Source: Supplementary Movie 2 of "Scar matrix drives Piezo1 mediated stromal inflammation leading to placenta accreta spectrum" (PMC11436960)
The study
The authors build a culture model of the uterine scar left by cesarean surgery and ask how the matrix under maternal endometrial stromal fibroblasts affects their interaction with invading placental trophoblasts.

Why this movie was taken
It is part of the in-situ spheroid invasion assay. Spheroids of HTR8/SVneo, a human extravillous trophoblast line, were placed on fibroblasts from patients that had been decidualized (hormone analogue and cAMP, 4 days) on one of two collagen-coated polyacrylamide gels. Left, Physio: flat, with the rigidity of normal endometrium. Right, Scar: stiffer, with aligned nanoscale ridges and more collagen. The orange-yellow signal is probably the nuclear H2B-mCherry that HTR8 cells carry in this study, in false colour; the fibroblasts are apparently unlabelled. The thin line around each spheroid is probably the traced area; the small dark central mark is not explained. Images were taken every 2 h; printed times run from 0 to 24 h. No scale is given.

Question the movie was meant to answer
How does the area covered by the trophoblasts change over time on each matrix, and does it differ between the two?

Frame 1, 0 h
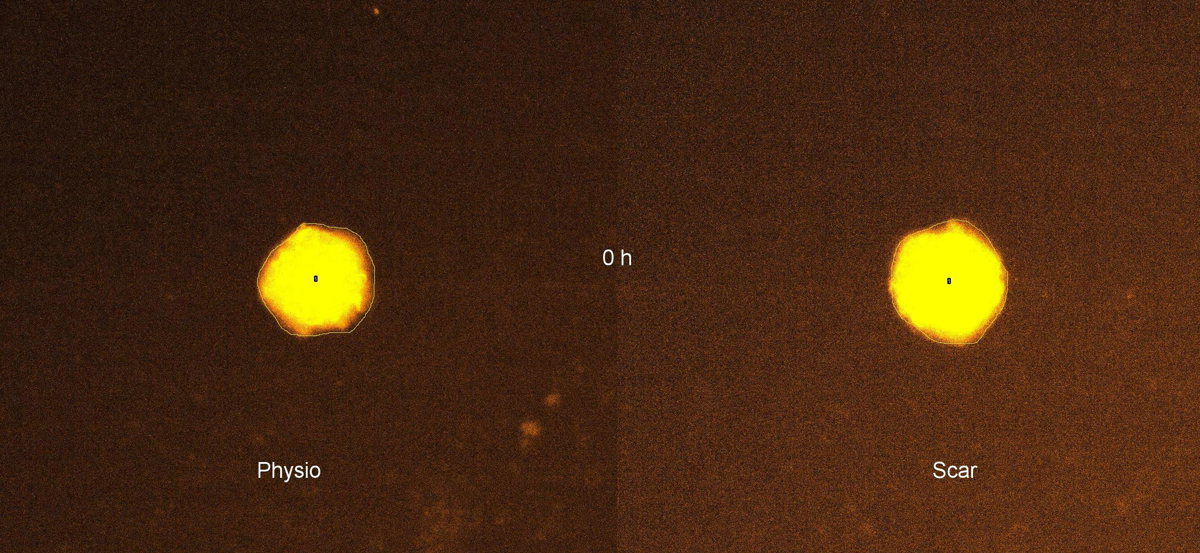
Extravillous trophoblasts are the placental cells that leave the anchoring villi, invade the decidua and remodel maternal arteries. The decidua is no passive substrate: from other work, its stromal fibroblasts, once decidualized by progesterone and cAMP signalling, can resist or permit invasion through their contractility, adhesion and the matrix they maintain. Here HTR8 spheroids stand in for the invading placenta and patient fibroblasts for the maternal barrier. To spread, trophoblasts must loosen contacts with one another, grip the fibroblasts or the collagen, and push between or displace the maternal cells. The experiment asks whether a stiff, ridged, collagen-rich bed changes how well those fibroblasts hold them back.

At 0 h neither spheroid has visibly begun to invade. Each trophoblast mass is compact and rounded, with no cells scattered beyond its edge, so cell–cell cohesion still dominates over attachment to the layer below. The nuclear label, probably H2B-mCherry, merges into one saturated mass because nuclei are stacked through the spheroid's depth. The two start at similar size, the Scar one perhaps slightly larger, so later growth should be judged against each starting area. The fibroblasts are unseen, so their response can only be inferred; the stronger haze on Scar should not be read as spread cells.

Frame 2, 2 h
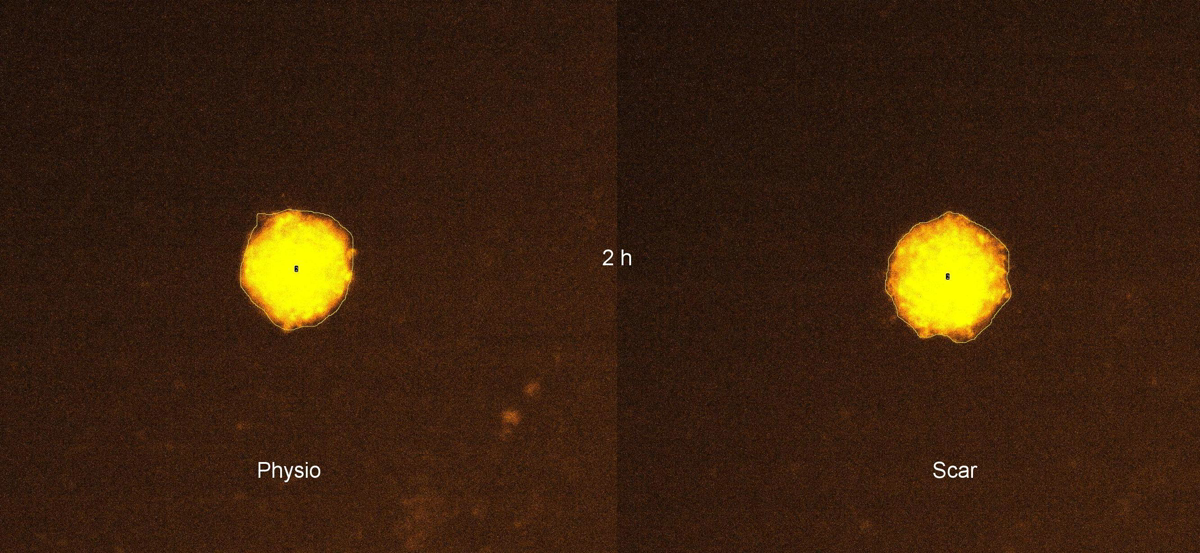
In the first two hours the trophoblasts are probably still settling and attaching, and any outward spread is at most slight. Both spheroids stay cohesive and cover nearly the same area as before, with perhaps a small gain on Scar that is too close to tracing error to count as a difference between the matrices. Their margins have become knobbly, with small groups of nuclei bulging outward, a little more evenly around the Scar spheroid. This fits rim cells loosening from their neighbours and testing the fibroblasts below through integrin-based adhesions, though the adhesions and fibroblasts cannot be seen. Nuclei are also easier to pick out near the edges, which could mean the rim is starting to flatten, but dimmer imaging would look similar.

The Physio spheroid has not migrated: nearby specks moved with it, so the field shifted. The haze on Scar has faded without any loss of cells, supporting the earlier view that it was background.

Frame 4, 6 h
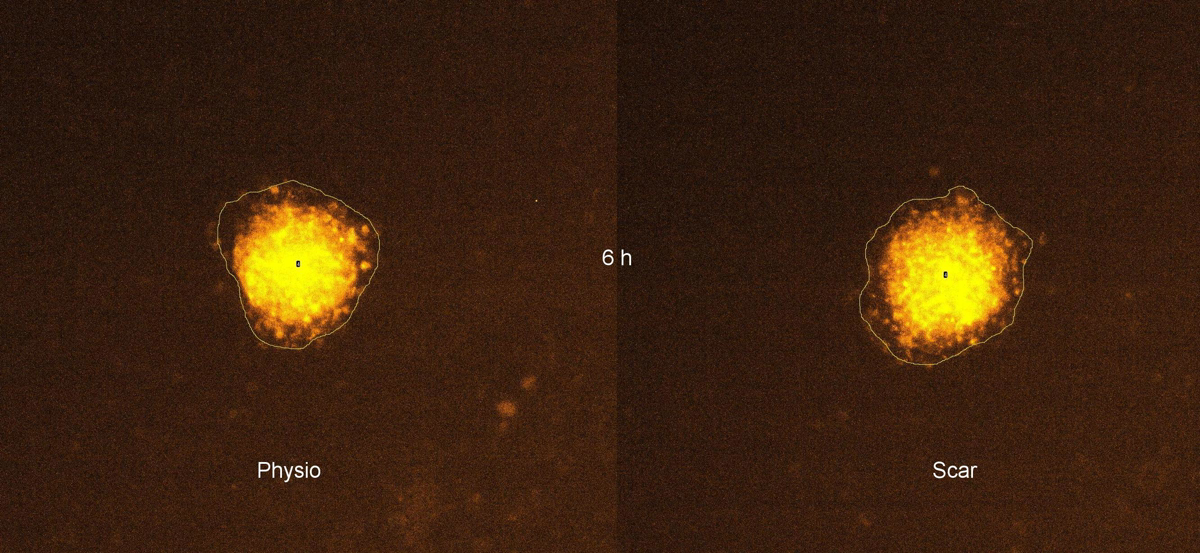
Both trophoblast masses have now begun to spread, moving from attachment into outward invasion. Rim cells are leaving the stacked mass for a thinner layer: separate nuclei now surround each core, and the saturated centre has broken into a grainier pattern. This supports the flattening suspected at 2 h; the background haze holds steady over these hours, so there is no sign that dimmer imaging explains it. The traced area has grown by about 1.8-fold on each matrix, with most of the gain after 4 h. Division is too slow to explain this in four hours, so the cells are mainly redistributing, probably because adhesion and traction at the rim now outcompete cell–cell cohesion.

Neither spheroid spreads evenly. On Scar, trophoblasts at one corner advance about twice as far as those on the slowest flank, and a few faint nuclei lie beyond the edge. On Physio, the mass spreads in lobes and lags along one flank, perhaps where fibroblasts resist locally. Scar still covers about a tenth more area, but it started larger by as much, so no matrix effect has appeared. Parts of both outlines enclose few nuclei, most clearly the leading Physio lobe, making the area less certain.

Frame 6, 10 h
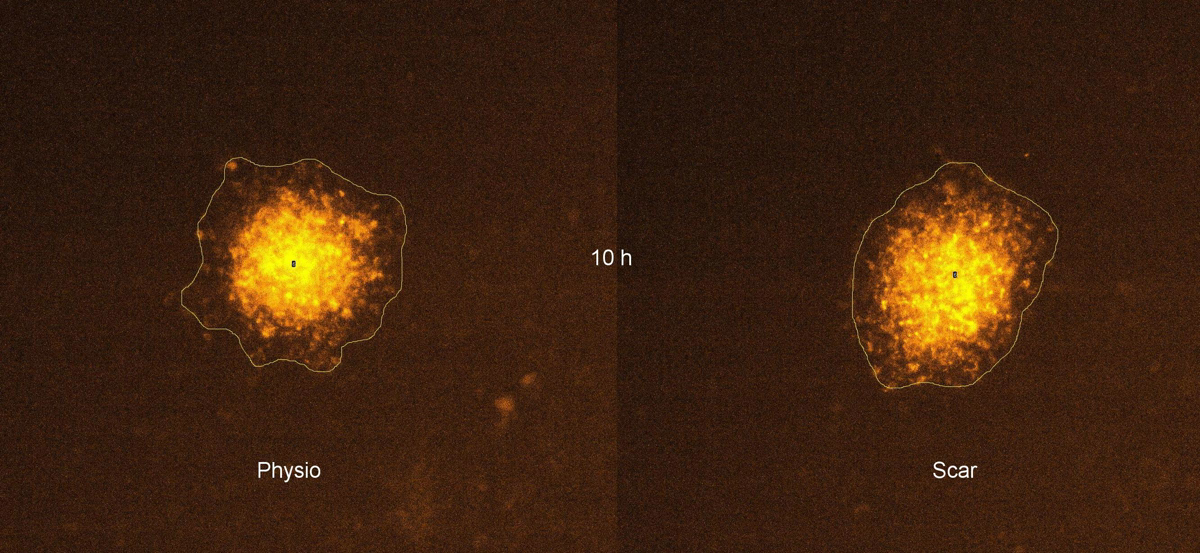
Both trophoblast sheets keep invading, but organised differently. On Scar, the H2B signal has broken into separate nuclei that thin out gradually and reach over most of the traced zone, so inner cells are probably moving down and outward behind the rim. On Physio, the core is loosening too, but a sparser fringe surrounds it, as if fewer, more separated cells lead. The background haze has not changed, so the loosening is probably real redistribution, not dimmer imaging.

The covered area has grown about 1.8-fold on Physio and 1.5-fold on Scar, which slows after 8 h. Physio has therefore caught up with a spheroid that started about a tenth larger, leaving the two nearly equal. Area shows no advantage for Scar, although part of the Physio gain is ground with few nuclei.

The lagging Physio flank has now pushed out a lobe, so any local fibroblast resistance there was not lasting. The Scar sheet is lengthening along one diagonal: its nuclei, and not just its outline, are now spread about 1.3 times as far along that axis as across it, whereas the Physio nuclei stay nearly round. Ridges or aligned fibroblasts could be guiding them, though neither is visible.

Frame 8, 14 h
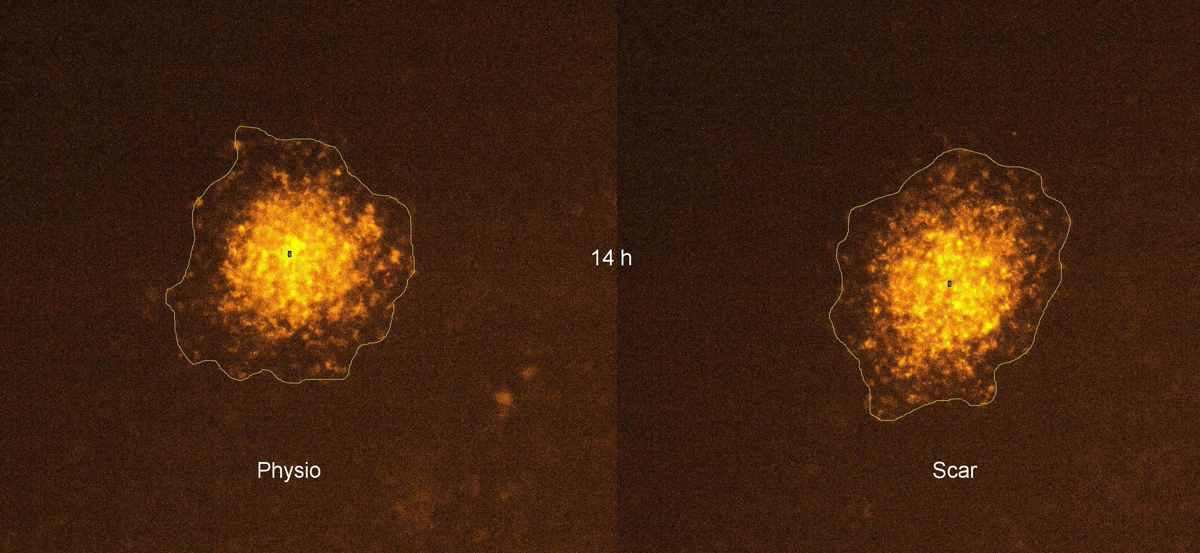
Both trophoblast sheets keep invading, and their organisation is converging. The Physio core is loosening as the Scar core did: its saturated centre has shrunk and separate nuclei reach further into the surrounding fringe. The earlier contrast therefore looks more like a delay than a different mode of invasion, although Scar nuclei still fill somewhat more of the traced zone. Inner cells are probably dropping into space opened by the rim.

Covered area has risen by roughly 1.3-fold on Physio and 1.35-fold on Scar. The slowing on Scar did not last, while Physio now gains ground more slowly than it did before 10 h; the two areas remain equal within tracing error, so no matrix effect can be claimed.

On Physio, a deep notch between two lobes at 12 h has mostly filled, fitting uneven, local yielding of the fibroblasts rather than a fixed barrier, though retracing could contribute. The Scar edge has become lobed too and advances on all sides, yet its nuclei keep the same long axis and the same elongation, about 1.3 to 1. This persistence fits guidance by ridges or aligned fibroblasts, but one uneven spheroid could show it by chance.

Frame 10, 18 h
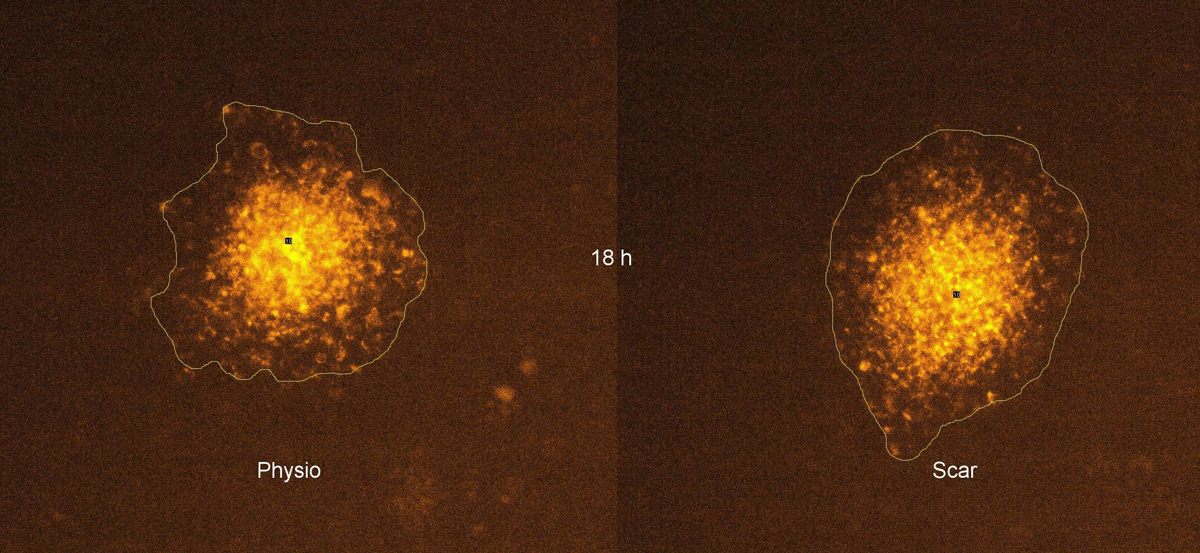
Both trophoblast sheets are still invading, and the Scar sheet pulls ahead again. From near-equal areas at 14 h, Scar grows by roughly 1.33-fold and Physio by about 1.24-fold, leaving Scar ahead by just under a tenth. That only restores the size difference the two spheroids began with: each now covers a little over five times its starting area. With one spheroid each and sparse, hand-traced edges, this is not yet a matrix effect.

On Physio, advance is patchy: one lobe broadens, and the sheet catches up with a rim cell that had moved ahead at 16 h, while part of the opposite edge has barely moved, perhaps where fibroblasts or their matrix still resist. Its nuclei now thin out from core to edge much as they do on Scar, so the convergence described at 14 h has continued. Ring-like signals in its fringe could be defocused nuclei or rounded cells.

On Scar, the lobed edge has become smoother, as if neighbouring cells advance together. Its tapered tip, at one end of the long axis, moves fastest, led by a few bright nuclei, and the nuclei as a whole stay elongated along that axis. This is consistent with guidance by ridges or aligned fibroblasts, although a leader-cell strand could look the same.

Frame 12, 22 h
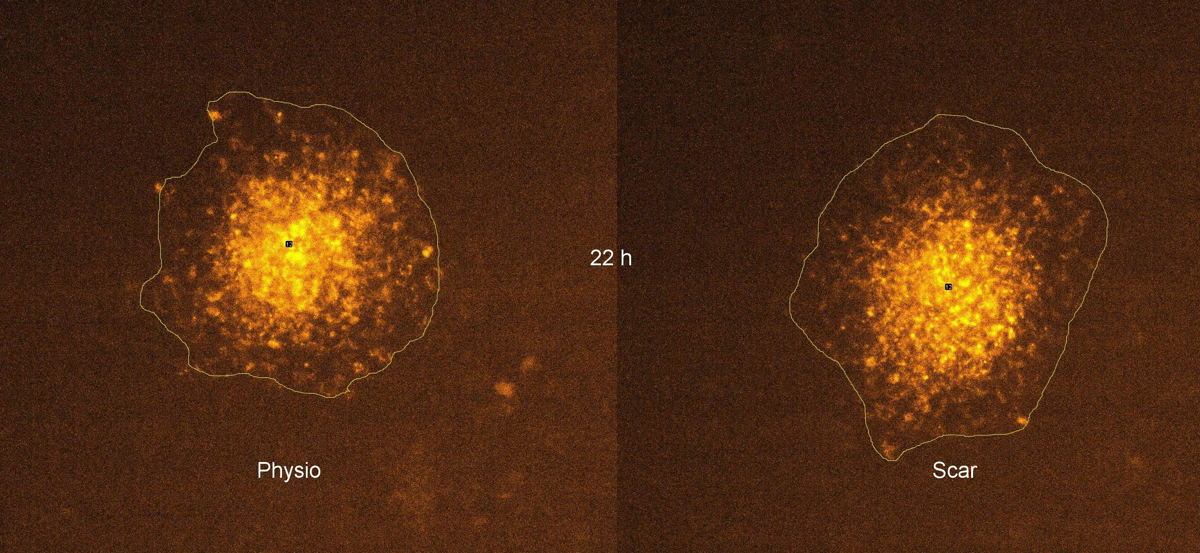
Both trophoblast sheets keep invading, each by about 1.2-fold. The smaller ratio does not mean a general slowdown: Physio adds about one starting area of new ground, the same as in the previous four hours, while Scar adds slightly less than before. Scar keeps its lead of around a tenth, no larger than its lead at 0 h. Scar's easing could reflect fewer stacked cells left to supply a longer perimeter, or fibroblast resistance.

On Scar, the fast tip has stalled while both flanks push outward, and a bright nucleus on the margin beside it has moved steadily away from the core. The sheet is therefore becoming rounder, although its nuclei remain somewhat elongated along the original axis; any guidance is partial, and other fronts can take over. Much of the new ground there holds few or faint nuclei, so its area is uncertain.

On Physio, trophoblasts have filled the notch on one side, leaving a smoother front, whereas an indentation persists between two slow rim nuclei on the opposite side, perhaps where fibroblasts still resist. On both matrices a dense core sits inside a sparse fringe. The clearest ring-like signal has gone, so it marked no stable structure.

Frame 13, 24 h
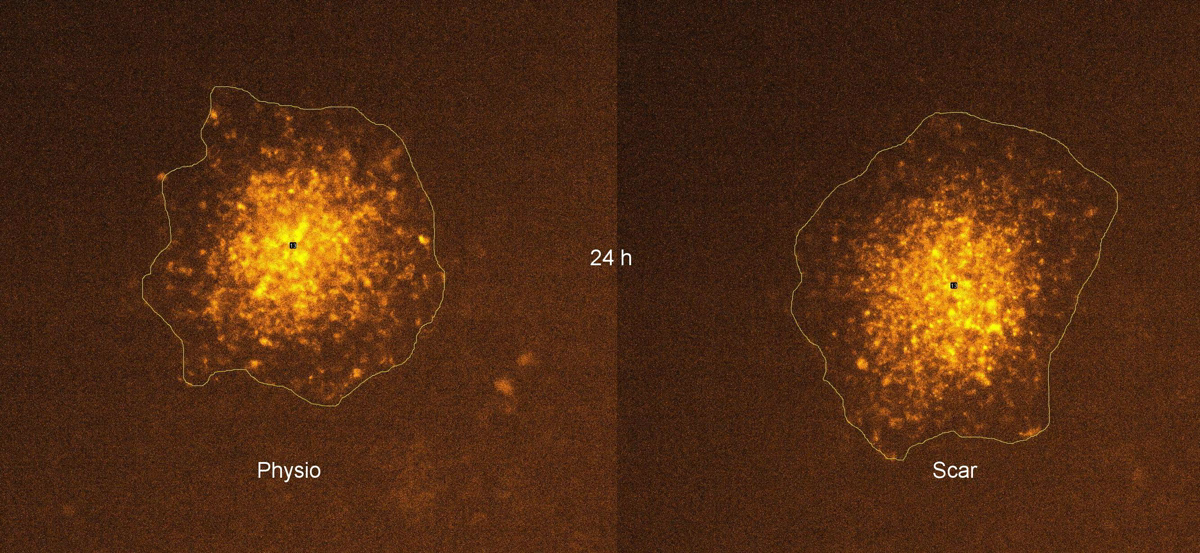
By 24 h both trophoblast sheets are still invading, but gains have shrunk: covered area rises by about 1.04-fold on Physio, its slowest step since the first hours, and 1.07-fold on Scar. Scar ends about 14% ahead, but it started about 11% ahead, so both have grown nearly sevenfold (about 6.7 and 6.9). Relative to its starting size, neither spheroid clearly invaded more, and this pair alone gives no evidence of weaker restraint by fibroblasts on the scar-like matrix.

On Scar, trophoblasts widen the sheet mainly at the shoulder opposite the tip, toward the other end of the long axis; the margin nucleus has moved farther out with others beside it, while the tip stays stalled. Its nuclei still spread about 1.2 times as far along that axis as across it, against nearly equal spread on Physio. This leaves weak guidance by ridges or aligned fibroblasts possible but unproven.

On Physio, the lower lobes and the side away from the slow rim nuclei advance, while the slow flank holds or falls back slightly, possibly through retracing. The indentation there remains, consistent with local fibroblast resistance or weak trophoblast traction. Both cores stay dense, a reserve not yet spread.

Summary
Invading trophoblasts must trade cohesion with one another for adhesion and traction on maternal tissue. In other work, decidualization raises fibroblast contractility and resistance to HTR8 invasion, and HTR8 signals can lower that contractility (PMC9485834, PMC12373941). Here only the trophoblasts, probably through nuclear H2B-mCherry, are seen; the fibroblast response is inferred. At 0 h both spheroids are compact, and to 2 h they spread little. By 6 h, rim cells leave the stacked mass and covered area has grown about 1.8-fold since 2 h, too quickly for division to explain. Physio spreads fastest from 6 to 10 h and briefly catches up with the larger Scar spheroid, then gains ground more slowly. Scar pauses at 8–10 h, speeds up again to 20 h, then eases. Cores loosen into separate nuclei, first on Scar, and by 18 h nuclei thin out similarly on both. Scar nuclei spread along one axis; Physio nuclei stay nearly round. At 24 h each sheet covers nearly seven times its starting area, and both cores still hold densely packed cells.

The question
The movie answers this partly. Trophoblast coverage clearly rises on both matrices: a slow start (0–2 h), faster spread from about 4 h, and a smaller gain by 22–24 h. The matrices do not clearly differ. Scar's area exceeds Physio's by about 11% at 0 h, is equal within error at 10–14 h, and leads by about 9% at 18 h and 14% at 24 h. Relative growth is therefore almost the same (about 6.9-fold on Scar, 6.7-fold on Physio), and the radius holding most of the nuclear signal grows slightly over twofold on both. With one spheroid each and hand-traced, sparsely populated edges, the late lead cannot establish that fibroblasts on scar-like matrix restrain invasion less. Replicates normalized to starting area are needed.

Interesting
1. Scar trophoblasts spread anisotropically. Their nuclei extend about 1.3 times as far along one constant axis as across it from 10 to 18 h, easing to 1.2 by 24 h, while Physio stays below 1.1. The elongation is clear; its cause is not. Ridges or aligned fibroblasts could guide them, but one uneven spheroid could do this by chance. Spheroids in another movie of this study stretch about 2.5-fold, so any guidance here is weak. Imaging ridge direction across replicates would test it.

2. Trophoblast nuclei become sparse or faint in the outer traced zone: by 24 h signal above background fills less than half the traced area on both matrices. Cell bodies may extend ahead of their nuclei, or fibroblasts may have been cleared there. Dim nuclei or generous tracing are alternatives, so confidence is low. Membrane-labelled trophoblasts with differently labelled fibroblasts would distinguish these.

3. Trophoblasts beside the persistent Physio indentation barely advance from 18 to 24 h while other fronts move. The stall is fairly clear; its cause is not. Fibroblasts may resist locally, or these trophoblasts may pull weakly. Fibroblast imaging with traction force microscopy, then local ablation of fibroblasts, would test this.

